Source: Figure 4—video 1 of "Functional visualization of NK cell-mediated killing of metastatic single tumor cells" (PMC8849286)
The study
The authors inject tumour cells into the bloodstream of mice and use whole-body bioluminescence and intravital two-photon microscopy of the lung to study how natural killer (NK) cells behave towards tumour cells lodged in lung capillaries.

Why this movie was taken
It is part of the imaging of tumour cells with a caspase-3 reporter in the living lung. The mouse is an NK-tdTomato mouse (NK cells express tdTomato), anaesthetised and ventilated, injected intravenously with B16F10 mouse melanoma cells carrying the FRET biosensor SCAT3 (B16-SCAT3). Colour in the tumour cells is the CFP/FRET ratio in intensity-modulated display, from blue (low) to red (high); brightness follows signal intensity. Caspase-3 activity raises the ratio. The caption says an NK cell is shown in white; the frames carry the label "NK" in white. The yellow arrowhead at the start is not explained in the caption. One panel; one image every 30 s; printed clock 0 to 60 min (its zero is not defined). Scale bar 10 µm.

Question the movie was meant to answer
Does the caspase-3 reporter signal in the tumour cells change during filming, in which cells and when, and where are NK cells at that time?

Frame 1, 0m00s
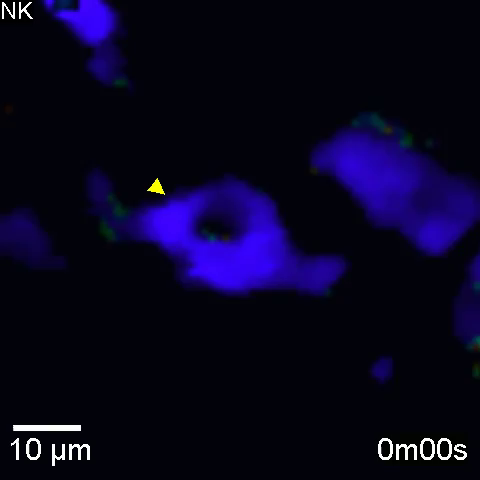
The melanoma cells have lodged in the lung's capillary bed, narrower than a tumour cell, where patrolling NK cells can meet them. From other work, an NK cell that recognises a target can release perforin and granzymes; granzyme B can then activate caspase-3, directly or through mitochondria. SCAT3 reports that step: caspase-3 cuts the linker between its two fluorescent proteins, FRET is lost and the CFP/FRET ratio rises. The experiment asks whether that happens here, and whether an NK cell is present when it does.

At the start, the tumour cells show no sign of caspase-3 activation, as the ratio is uniformly low through their bodies. The central cell is stretched over roughly 30 µm with tapering extensions, and a neighbour is similarly elongated, probably moulded by the capillaries that hold them. Neither is blebbing or fragmenting. The central cell encloses an area 6–7 µm across that is nearly as dark as the space outside, so the cell is more likely bent into a loop around a gap than showing a nucleus that excludes the sensor. Scattered higher-ratio specks sit where reporter is scarce, so they are more likely autofluorescence or ratio noise than local caspase activity. No NK cell is visible yet, so this is a baseline before any contact seen in this plane.

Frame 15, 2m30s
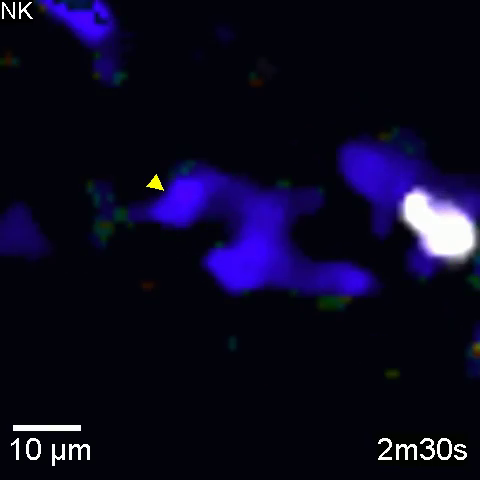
An NK cell has crawled into the field and reached the neighbouring tumour cell. It appears at the edge at 1m00s, advances about 10 µm over the next minute, then its front hardly moves in the last 30 s. That slowing fits an NK cell stopping to probe a target, but 30 s is too short to call it arrest, and overlap in this view does not prove membrane contact. The neighbour's ratio stays low where it can be seen, so there is no detectable caspase-3 activation yet; granzyme delivery and caspase processing would probably take longer.

The central cell, with no NK cell touching it in view, opens its loop into a branched shape by 1m30s and extends its far process by several µm. The gap it enclosed becomes continuous with the outside. The cell is probably remodelling around capillary walls, although focal drift could contribute. Its ratio also remains low.

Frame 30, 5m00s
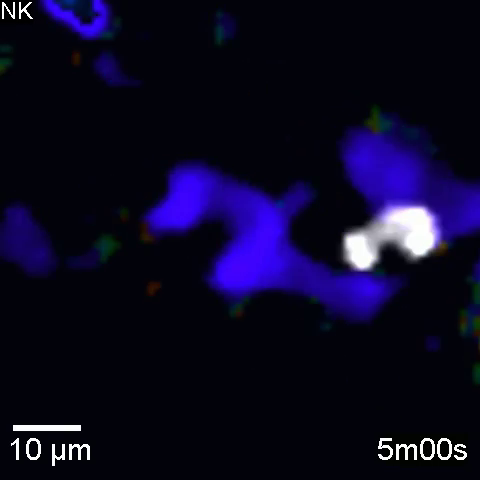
The NK cell lingers beside the neighbouring tumour cell, then reaches toward the central one. It shifts only about 5 µm by 4m00s and rounds up along the way, so the slowing noted earlier was a real pause of at least two minutes, consistent with target probing. From 4m00s it pushes out a faint protrusion, and by 5m00s this has become a distinct lobe joined to the body by a dim, thin bridge. The cell probably polarises actin toward a new front while its rear stays by the neighbour. The lobe lies within 1–2 µm of the central cell's far process, but contact is not resolved.

That process has widened and lengthened by a few µm. The central cell's ring closes again at 3m00s and reopens by 3m30s, so its opening was not lasting remodelling; a flexible arm or focal movement could explain it.

Both tumour cells keep a low ratio, so this pause has not yet produced detectable caspase-3 activation.

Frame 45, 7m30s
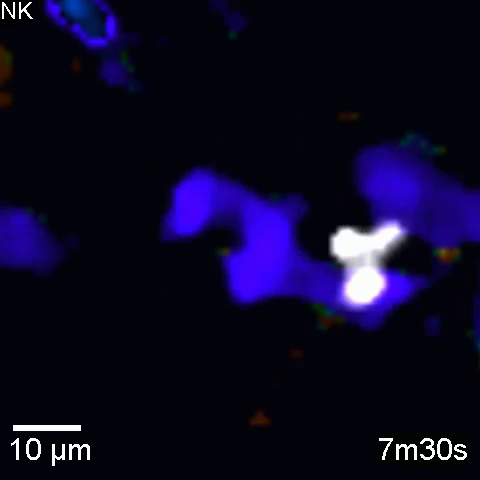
The NK cell is shifting its attention from the neighbouring tumour cell to the central one. Its leading lobe crosses the remaining gap within 30 s and overlaps the central cell's far process by 5m30s, then holds that position for two minutes. Such anchoring would fit adhesion and early synapse formation, but the overlap still cannot prove membrane contact.

The rear lobe stays beside the neighbour until 7m00s, so the NK cell spans both targets. By 7m30s that lobe has shrunk to a narrow tail while the middle has swelled and brightened. The NK cell is probably retracting its rear by actomyosin contraction, pushing cytoplasm forward through a tight space, although two overlapping NK cells are not excluded.

Both tumour cells keep a low ratio and an intact outline. A higher-ratio spot at the NK lobe's edge appears only at 6m30s, and the intermediate ratio inside the distant cell at the field's edge flickers, so neither is convincing caspase-3 activation.

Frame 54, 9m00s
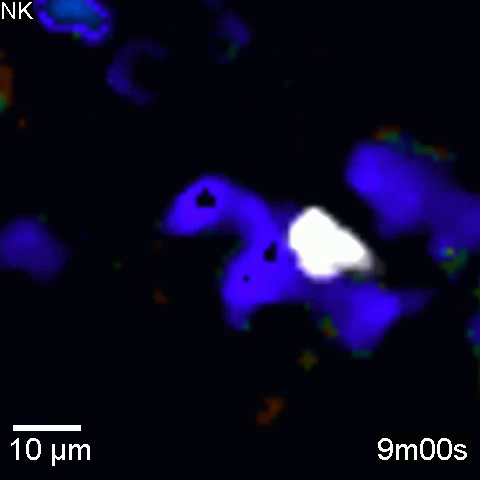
The NK cell leaves the neighbouring tumour cell, then gathers itself against the central cell's main body. Its tail withdraws from the neighbour by 8m00s, leaving two rounded lobes joined by a thin bridge at 8m30s. Within the next 30 s the lobe over the far process is gone and one compact body has advanced about 4 µm to the central cell's side. The persistent bridge favours one cell pulling its cytoplasm together, probably by actomyosin contraction, though two cells overlapping remains possible. The lobe I called anchored therefore held for about three minutes but was not a lasting attachment, and cytoplasm did not keep flowing into it.

The process it left keeps its low ratio and intact outline, so this encounter shows no detectable caspase-3 activation yet. Sharp-edged holes appear in the central cell's brightest regions from 8m30s; these are more likely saturated or masked pixels than vacuoles, and saturation may also explain the distant cell's intermediate-ratio interior.

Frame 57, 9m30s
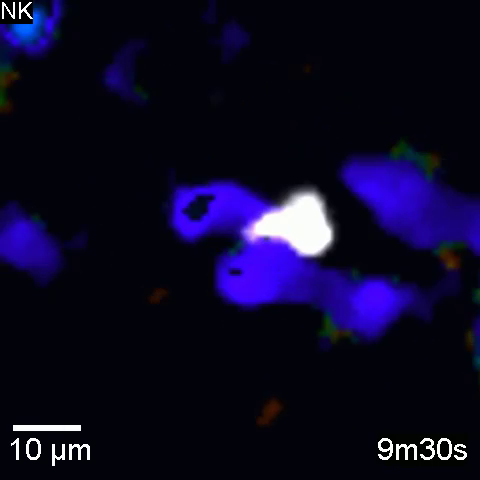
The NK cell is now pushing into the waist of the central tumour cell, between its curved arm and its main body. Within 30 s, the compact NK cell grows a tapered protrusion about 6 µm long into this notch, and its rear follows by a similar distance. It is therefore crawling rather than only stretching, probably with actin pushing the front and myosin contracting the rear. The protrusion could be probing the target surface or following a narrow path between cell and vessel wall.

The tumour cell's arm and body no longer visibly join where the NK cell lies. The bright NK signal may simply hide the neck, but the NK cell could also be indenting it or wedging between two touching tumour cells; this view cannot show that a cell was severed.

Both parts keep a low ratio and neither fragments, so this closer encounter has no detectable caspase-3 response yet. Higher-ratio specks in the notch lie at its dim edge and were already faintly present.

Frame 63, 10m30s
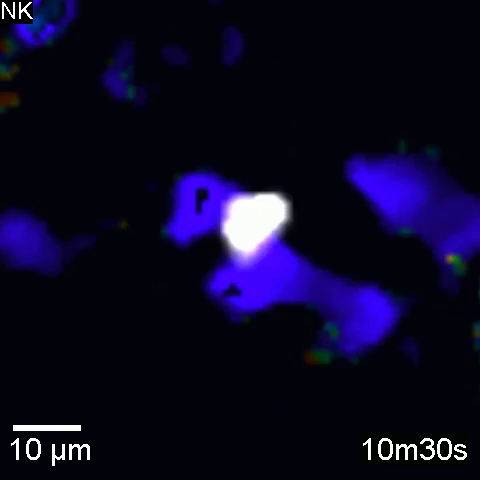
The NK cell settles into the notch between the central tumour cell's arm and main body, touching or overlying both in this view. Its tapered protrusion broadens into a blunt lobe and gains about 3 µm by 10m00s, when the whole cell is roughly 13 µm long. In the next 30 s the front advances only about 1 µm while the rear closes up by about 3–4 µm, leaving a compact cell. Probably myosin contraction is drawing the rear in behind a front that is blocked or adherent. That would suit the start of a synapse, but a tight vascular space could also stop it, and the hold is too short to call arrest.

The tumour cell's main body now has a shoulder along the NK cell's flank, so the two may be deforming one another. The arm and body meet only where the NK signal hides them, so whether they are one cell stays open.

Both parts keep a low ratio without blebbing, so there is still no detectable caspase-3 activation about a minute after the NK cell entered the notch.

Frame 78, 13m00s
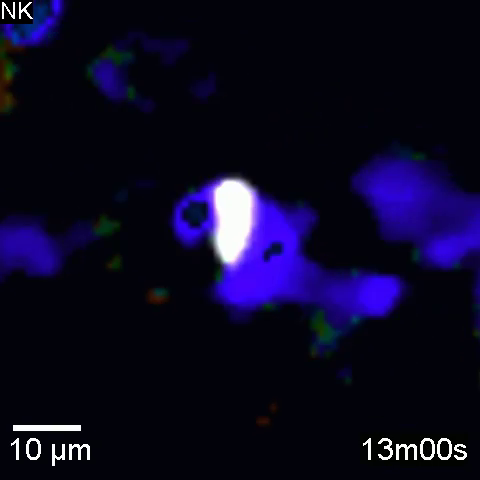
The NK cell stays pressed between the central tumour cell's arm and main body, now about 3.5 minutes after entering the notch. It lengthens from roughly 10 to 12–13 µm by 11m00s, advances a few µm along the main body by 11m30s, then draws back about 4 µm by 13m00s. That back-and-forth with little net travel fits probing of an engaged target better than simple passage, although a confined path could also hold it.

The tumour cell's main body extends along the NK cell's flank by 11m00s, so the two probably mould one another. The small low-ratio projection on the body's outer side may not belong to this cell, as it stood apart as a separate dot at 3m00s and 5m30s. Around 11m30s tumour signal runs past the NK cell's upper end and rejoins arm to body, which weakens the idea of severing. The arm later compacts, perhaps by retraction or tilting out of plane.

The ratio stays low without blebbing. The arm's enlarging hole has a dim, intermediate-ratio interior, but the other holes shift between frames, so saturation remains likelier than caspase-3 activation.

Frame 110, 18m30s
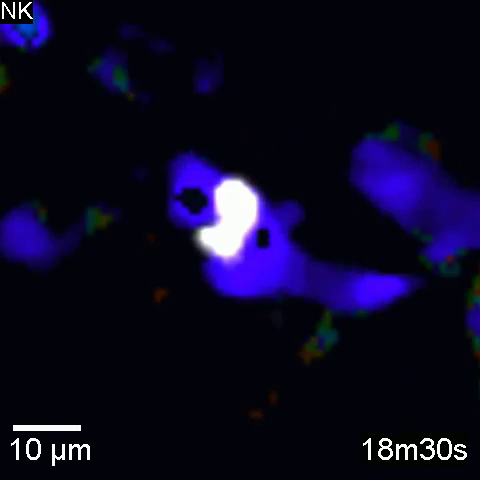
The NK cell now holds its place between the central tumour cell's arm and main body, about nine minutes after entering the notch. Its upper end stays within 1–2 µm while the lower end broadens by 13m30s, curls under the arm by 15m30s and remains a side lobe at 18m30s. An anchored body with a mobile end fits adhesion with continued actin-driven probing better than passage. A tight capillary could also trap it, and no synapse or granule release can be seen.

The arm swings around the NK cell, reaching out below it at 14m30s, tapering the opposite way at 16m30s and broadening there by 18m30s, while the main body barely shifts. That fits a flexible process or a separate small cell, so the join remains uncertain.

Prolonged engagement has still not produced detectable caspase-3 activation: the ratio stays low, with no clear blebbing. The arm's hole loses its intermediate-ratio interior, and other holes come and go within a minute, further favouring saturation or masking.

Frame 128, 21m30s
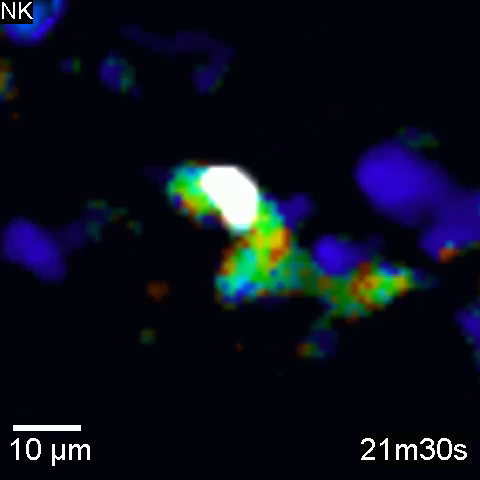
The central tumour cell now activates caspase-3, about 12 minutes after the NK cell entered the notch and with it still there. Faint specks in the far process at 20m00s and 20m30s are equivocal. By 21m00s the ratio has risen in patches covering about a third of the arm and far process and less of the main body, and by 21m30s it is raised over about nine-tenths of all three. This abrupt, cell-wide switch fits caspase amplification after granzyme delivery; in cultured targets of NK cells, caspase-3 activity followed granzyme B by about 6 minutes (PMC6092488). Delivery itself is unseen here, and timing cannot prove cause.

The near-synchronous rise makes the arm probably part of this cell. The side projection stays low, so it probably belongs to another cell, as may the small lobe beside the far process.

The NK cell withdraws its lower lobe and shifts a few µm toward the arm without leaving. The briefly visited neighbour keeps a low ratio and steady brightness, arguing against a field-wide artefact. The converting cell dims as its ratio rises, which loss of FRET could explain if brightness mainly follows the acceptor; the mottling is probably ratio noise during partial cleavage. Clear blebbing is absent.

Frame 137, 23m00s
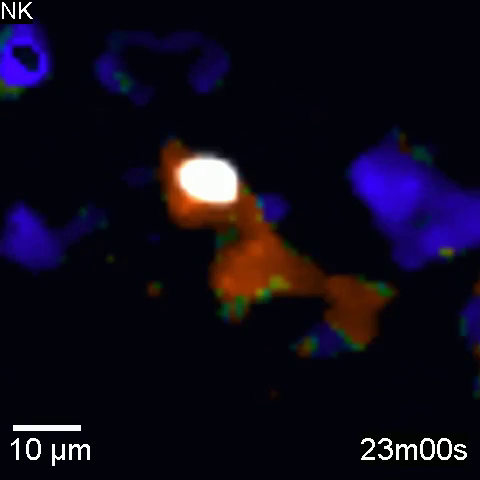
The central tumour cell completes its caspase-3 switch while the NK cell stays against it. The ratio climbs from patchy to nearly uniformly high through main body and far process by 22m30s, and the arm's tip catches up by 23m00s. Most of the detectable rise therefore takes about 1.5–2 minutes from 21m00s, as expected when active caspase-3 spreads through shared cytoplasm and cuts most of the sensor. The cell's brightness has fallen by nearly half since 20m00s while the neighbour's has not. Loss of FRET could cause that without leakage, and the signal still fills the cell smoothly.

The side projection keeps its low ratio, supporting a separate cell. The small lobe beside the far process joins the briefly visited neighbour by a thin, low-ratio strand at 22m00s, so it probably belongs there. Caspase activation stays confined to one cell.

The NK cell rounds up and shifts about 3–4 µm into the arm's curve, perhaps loosening its hold on the main body. The far process shortens and its waist narrows, perhaps through early contraction, though tilt is possible; there is no clear blebbing.

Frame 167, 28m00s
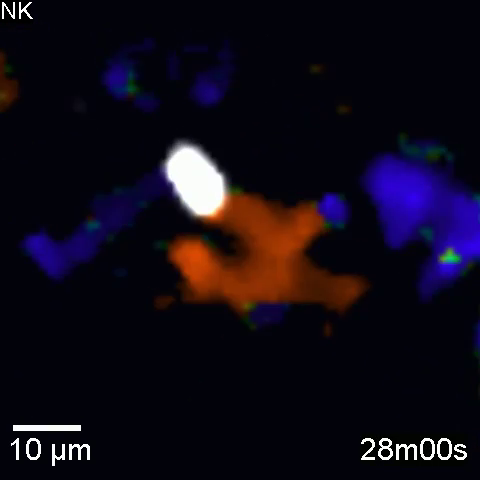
The caspase-3 switch holds in the central tumour cell while the cell pulls its arm away from the NK cell. Its ratio stays uniformly high, as expected because cutting SCAT3's linker is irreversible. The arm uncurls between 23m30s and 25m30s, leaving only its stump against the NK cell. Caspase cleavage of ROCK1, which drives contraction of apoptotic cells (PMC8087448), could be responsible. The cell also extends side branches, though, and its projected area does not fall, so passive reshaping remains possible. Clear blebbing is still absent.

The NK cell lengthens to about 12 µm but ends only about 2 µm from where it was, staying at the stump seven minutes after activation. In other work, blocking target caspases prolongs NK contact (cited in PMC6122987), so release may be pending. A low-ratio tumour cell's thin process reaches the NK cell's other side at 24m00s to 24m30s, a possible next target with no response yet.

The side projection, hidden for a few minutes, reappears at 28m00s, still low beside a high-ratio branch, again favouring a separate cell. At the field's edge a low-ratio cell leaves view at 24m00s. The high-ratio patch left there is not its conversion, because similar signal had flickered at that edge since about 6m00s; no distinct NK cell is visible beside it.

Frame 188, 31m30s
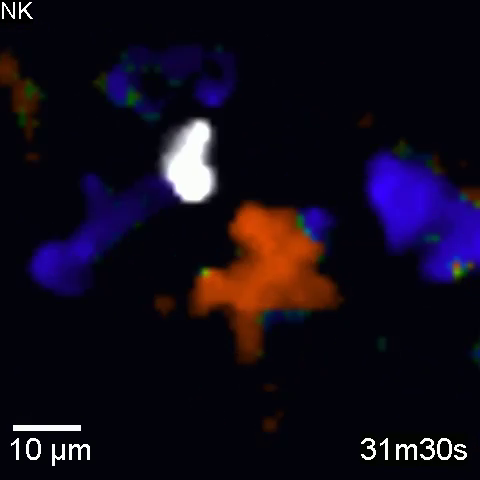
The NK cell separates from the caspase-active tumour cell about nine minutes after the switch, so the release I suggested might be pending has now occurred in this view. The arm still meets it at 30m00s, but a gap of about 3 µm is open by 30m30s and about 5 µm by 31m30s. When the gap opens, the tumour cell's arm withdraws farther than the NK cell moves, so target contraction probably helps break contact. In other work, caspase activity in the target likewise favours NK detachment (cited in PMC6122987).

The NK cell meanwhile extends its opposite end, faint from 30m30s and bright by 31m30s. It is probably repolarising and moving cytoplasm toward a new front, now within a few µm of another low-ratio tumour cell. Its body still meets the thin process of the low-ratio cell beside it, which shows no caspase response.

The dying cell stays uniformly high and becomes somewhat shorter overall, yet it puts out a process again from 29m00s, so it is reshaping without clear blebbing. At the field's edge, the high-ratio patch enlarges from 29m30s and is mottled, leaving its identity uncertain.

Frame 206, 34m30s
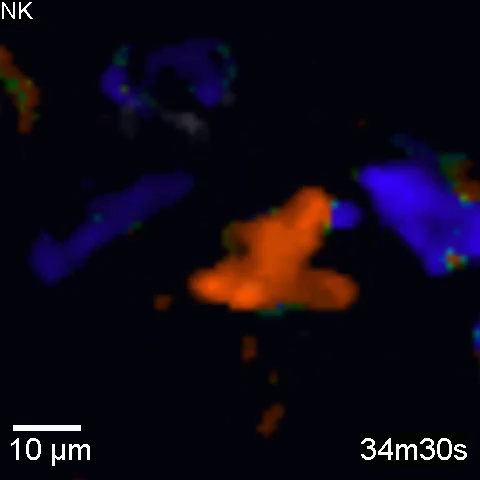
The NK cell releases the low-ratio tumour cell's thin process and probably crawls out of the imaged volume. Its lower end draws up by 32m30s, the visible body shrinks to about 5 µm by 33m00s, and only dim signal remains near the upper tumour cell from 33m30s. By 34m30s this is two faint patches about 9 µm apart, so the cell may be stretched at another depth, or a second NK cell may lie there. The tumour cells stay in view and the NK signal shrinks before dimming, so depth movement is likelier than focal drift or bleaching; NK lysis is not excluded. The new front I proposed therefore led to no clear engagement in this plane.

The released cell keeps a low ratio after about eight minutes of apparent contact, so contact alone did not produce detectable caspase activity here, although the central cell took longer.

The dying cell stays uniformly high without its killer. It retracts its newest process by 32m30s, then extends another beside the low-ratio side projection as the arm stump recedes. Probably residual actomyosin activity or vessel forces reshape it; clear blebbing remains absent. The projection shifts with it but stays low, again favouring a separate, adherent cell.

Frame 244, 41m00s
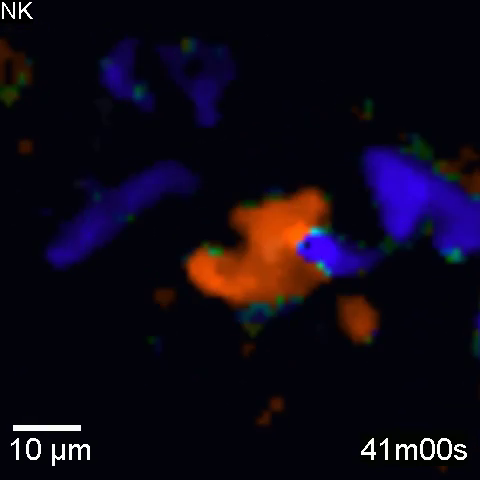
The large low-ratio neighbour sends an arm across to the dying tumour cell about 17 minutes after the caspase-3 switch. It extends a short process at 37m30s, and by 38m00s a continuous thin arm runs from it into the notch above the dying cell's far process. From 38m30s the connecting part is lost from view, leaving a tapered low-ratio body pressed there, probably still joined outside the plane. That body stays low against the dying cell; intermediate values and dark holes at their border probably reflect mixed and saturated signals. The side projection is still visible beside it until 39m30s, then is lost or merges.

The dying cell draws its far process out into a bulb about 6 µm across, held by a thin, high-ratio stalk at 39m30s. No stalk is visible from 40m00s, but the gap narrows from about 5 to 3–4 µm by 41m00s. A hidden tether is therefore likelier than a shed apoptotic body, and pinching off is not established. Caspase-driven contraction or flow could stretch the process.

Dim NK signal brightens under the upper tumour cell at 35m00s to 35m30s, fades by 37m30s, then appears intermittently beside the elongated low-ratio cell from 38m00s to 40m00s. One NK cell, perhaps a second, may be crawling past at another depth. That tumour cell shows no caspase response.

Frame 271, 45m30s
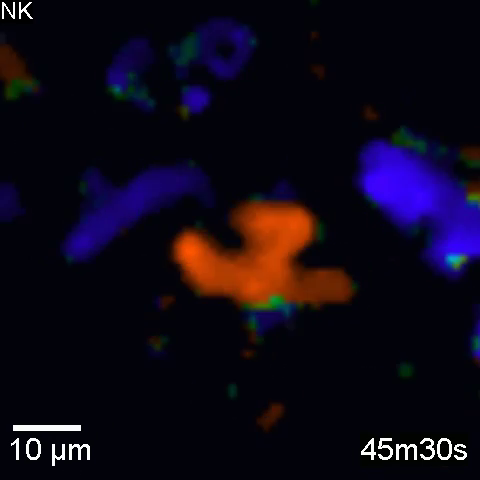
The large low-ratio neighbour withdraws the process it had pressed against the dying tumour cell. The low-ratio body in the notch joins it through a branched strand by 42m30s and a continuous arm at 43m00s, and only a stub remains by 44m00s. The neighbour can thus reach out about 10 µm, lie against a dying cell for about five minutes and pull back. Its ratio stayed low despite this close apposition, so caspase activation did not visibly spread between the cells.

The dying cell takes its bulb back. The bulb approaches at 41m30s with a faint trace between them, and by 42m00s one continuous process occupies its place. It was therefore probably the far process's tip all along, still connected outside the plane, though overlap with a detached fragment is possible. The process then lengthens to about 8 µm while the ratio stays uniformly high 24 minutes after activation, without clear blebbing.

The upper tumour cell closes into a ring with a separate round body below it by 45m30s; its low ratio favours reshaping or partial sectioning over apoptosis. No NK cell is clearly visible nearby.

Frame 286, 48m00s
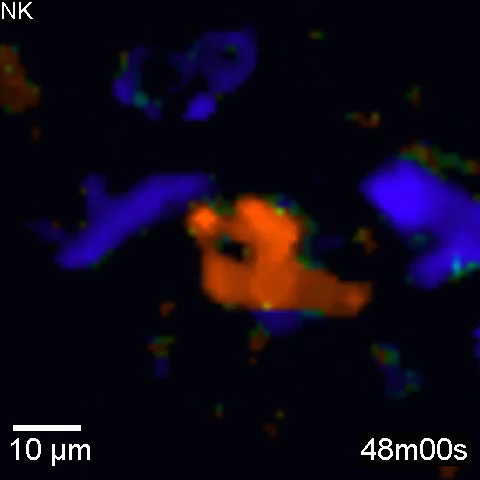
The dying tumour cell is still being vigorously reshaped, about 27 minutes after its caspase-3 switch and with no NK cell visible nearby. The limb opposite its far process, a side branch of the main body rather than the old arm stump, swings about 6 µm between 47m00s and 47m30s. By 48m00s its tip bends against the elongated low-ratio cell and meets the main lobe, closing a ring. The far process tapers and lengthens by 2–3 µm. Caspase-driven actomyosin contraction or capillary forces could produce this. The limb's tip also swells into a knob about 4 µm across on a narrow neck, possibly an early bleb, but one frame and the overlap leave this uncertain. The high ratio and retained signal show that cleaved reporter has not obviously leaked out, so the membrane is probably intact.

The elongated cell stays low beside that tip. The upper cell's ring and separate round body rejoin by 47m00s, supporting partial sectioning rather than fragmentation. The edge's high-ratio patch persists and shows more area, making transient noise unlikely, though its identity and trigger remain unknown.

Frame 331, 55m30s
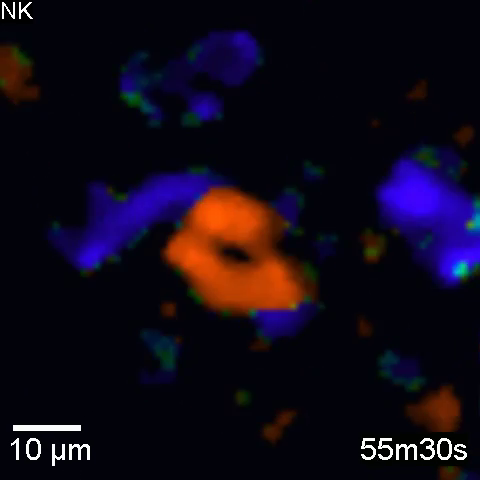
The dying tumour cell folds itself into a compact ring about 34 minutes after its caspase-3 switch. Its far process shortens in steps to a blunt lobe by 51m30s and has almost disappeared by 55m30s, a withdrawal of about 8 µm. The cell's overall length falls from about 29 to 20 µm, but its projected area stays near 250 µm² or above, so this is retraction and folding without clear loss of volume. Caspase-driven actomyosin contraction could do this, though the process could also have tilted out of plane. The cell keeps a uniformly high ratio and sheds no visible fragment, so it has probably not yet lysed.

The possible bleb I noted is more likely the swinging limb's tip: the knob hardly grows through 50m30s, merges into a thick ring by 51m30s, reappears at 52m00s and 54m00s and is absorbed again.

Low-ratio tumour material stays pressed along the dying cell's flank, and the elongated cell touching its tip also shows no caspase response.

A high-ratio body about 8 µm across appears at the field's far side by 53m00s and persists. It may be a caspase-active cell or fragment arriving from elsewhere, since no low-ratio cell is seen converting there. No NK cell is visible.

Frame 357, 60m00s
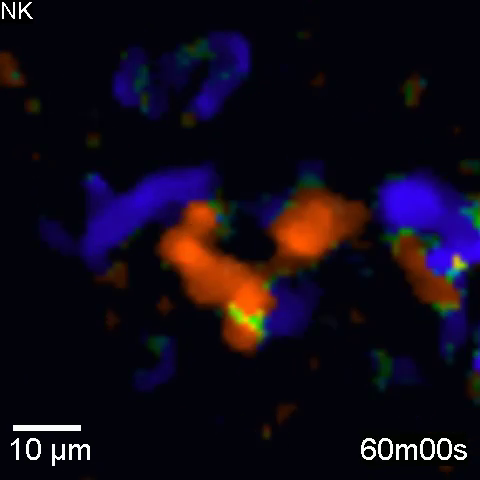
The dying tumour cell unfolds and stretches apart about 39 minutes after its caspase-3 switch, still held together by a thin, dim bridge. Its ring opens into a V at 57m30s, closes again at 58m00s and reopens by 58m30s. Then, in the last 30 s, one limb moves about 6 µm from the rest and the cell's length grows from about 23 to 30 µm. Such repeated opening and closing shows that the folding is reversible. Capillary forces, perhaps with caspase-driven contraction, could stretch it; this may begin apoptotic fragmentation, but no piece has clearly detached. A terminal knob sits across an intermediate-ratio band, probably mixed signal where low-ratio tumour material overlaps. The reporter remains high and retained, so lysis is not evident.

The distant high-ratio material elongates, appears as two pieces at times and shifts roughly 20 µm until some of it lies against the large low-ratio neighbour, which extends a low-ratio process along it from 57m30s. Its dimness and motility make an autofluorescent leukocyte as plausible as the caspase-active cell or fragment I suggested.

That neighbour stays low, as do the other low-ratio tumour cells, and no NK cell is visible. Caspase-3 activation was thus directly observed in only one followed cell, during NK contact.

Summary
Melanoma cells lodged in lung capillaries are met by a crawling NK cell, and SCAT3 reports when a tumour cell's caspase-3 cuts the sensor. The NK cell enters at about 1m00s, pauses beside one tumour cell, reaches the central cell at 5m30s and settles in its notch at 9m30s. It then keeps its place while its free end moves, as expected of an adherent cell still probing. The central cell's ratio stays low until about 21m00s, then rises throughout the cell by 23m00s as its signal dims by nearly half, while a neighbour's stays steady. Caspase amplification after granzyme delivery would explain this switch, but delivery is not visible. The NK cell remains until about 30m00s, separates by 30m30s as the target's arm withdraws, and is largely gone by 33m30s. Dim NK signal, possibly a second cell at another depth, lingers until about 40m00s without clear engagement. The dying cell folds, extends and stretches until 60m00s, keeping its high ratio, its reporter and its projected area, so lysis is not evident. A bulb that seems to separate at 40m00s rejoins by 42m00s. Low-ratio neighbours, even touching ones, show no convincing response.

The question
The movie answers this clearly for one cell and partly overall. The central tumour cell changes from low to high ratio: faint specks at 20m00s to 20m30s are equivocal, patches are clear at 21m00s, the rise is widespread at 21m30s and nearly complete by 22m30s to 23m00s. One NK cell, possibly two overlapping earlier, is against it throughout, about 15 minutes after first overlap and 12 after entering the notch. No other followed tumour cell clearly converts. A high-ratio patch at the field's edge flickers from about 6m00s and enlarges from 29m30s, and a high-ratio body arrives by 53m00s; both have unknown origins. The sequence supports NK-triggered killing, but one event without visible granule release or an NK-free control cannot prove cause.

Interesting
1. Contact does not always trigger caspase-3. The first neighbour is contacted for about five minutes and another cell's process for about eight, without response. Killing may need longer or stronger engagement, or sublethal hits may add up, as shown for cytotoxic T cells (PMC8410835). Confidence is low, as contact is unresolved. Test: relate dwell time to target calcium and caspase signals across many encounters, with perforin-deficient NK cells as controls.

2. NK separation follows activation by about nine minutes, as the target's arm withdraws. Caspase-driven contraction may help release the killer; blocking target caspases prolongs NK contact in other work (cited in PMC6122987). Confidence is moderate for the sequence, low for the mechanism. Test: measure contact duration with caspase-resistant ROCK1 or caspase-inhibited targets.

3. The dying cell keeps reshaping and retains reporter for about 39 minutes, without clear blebbing, whereas targets in the paper's culture movie round up and bleb. Capillary confinement or flow may alter apoptotic shape and delay lysis. Confidence is moderate for retention, low for cause. Test: image volumes with a vessel label and membrane-integrity dye, comparing confined and unconfined cells in culture.

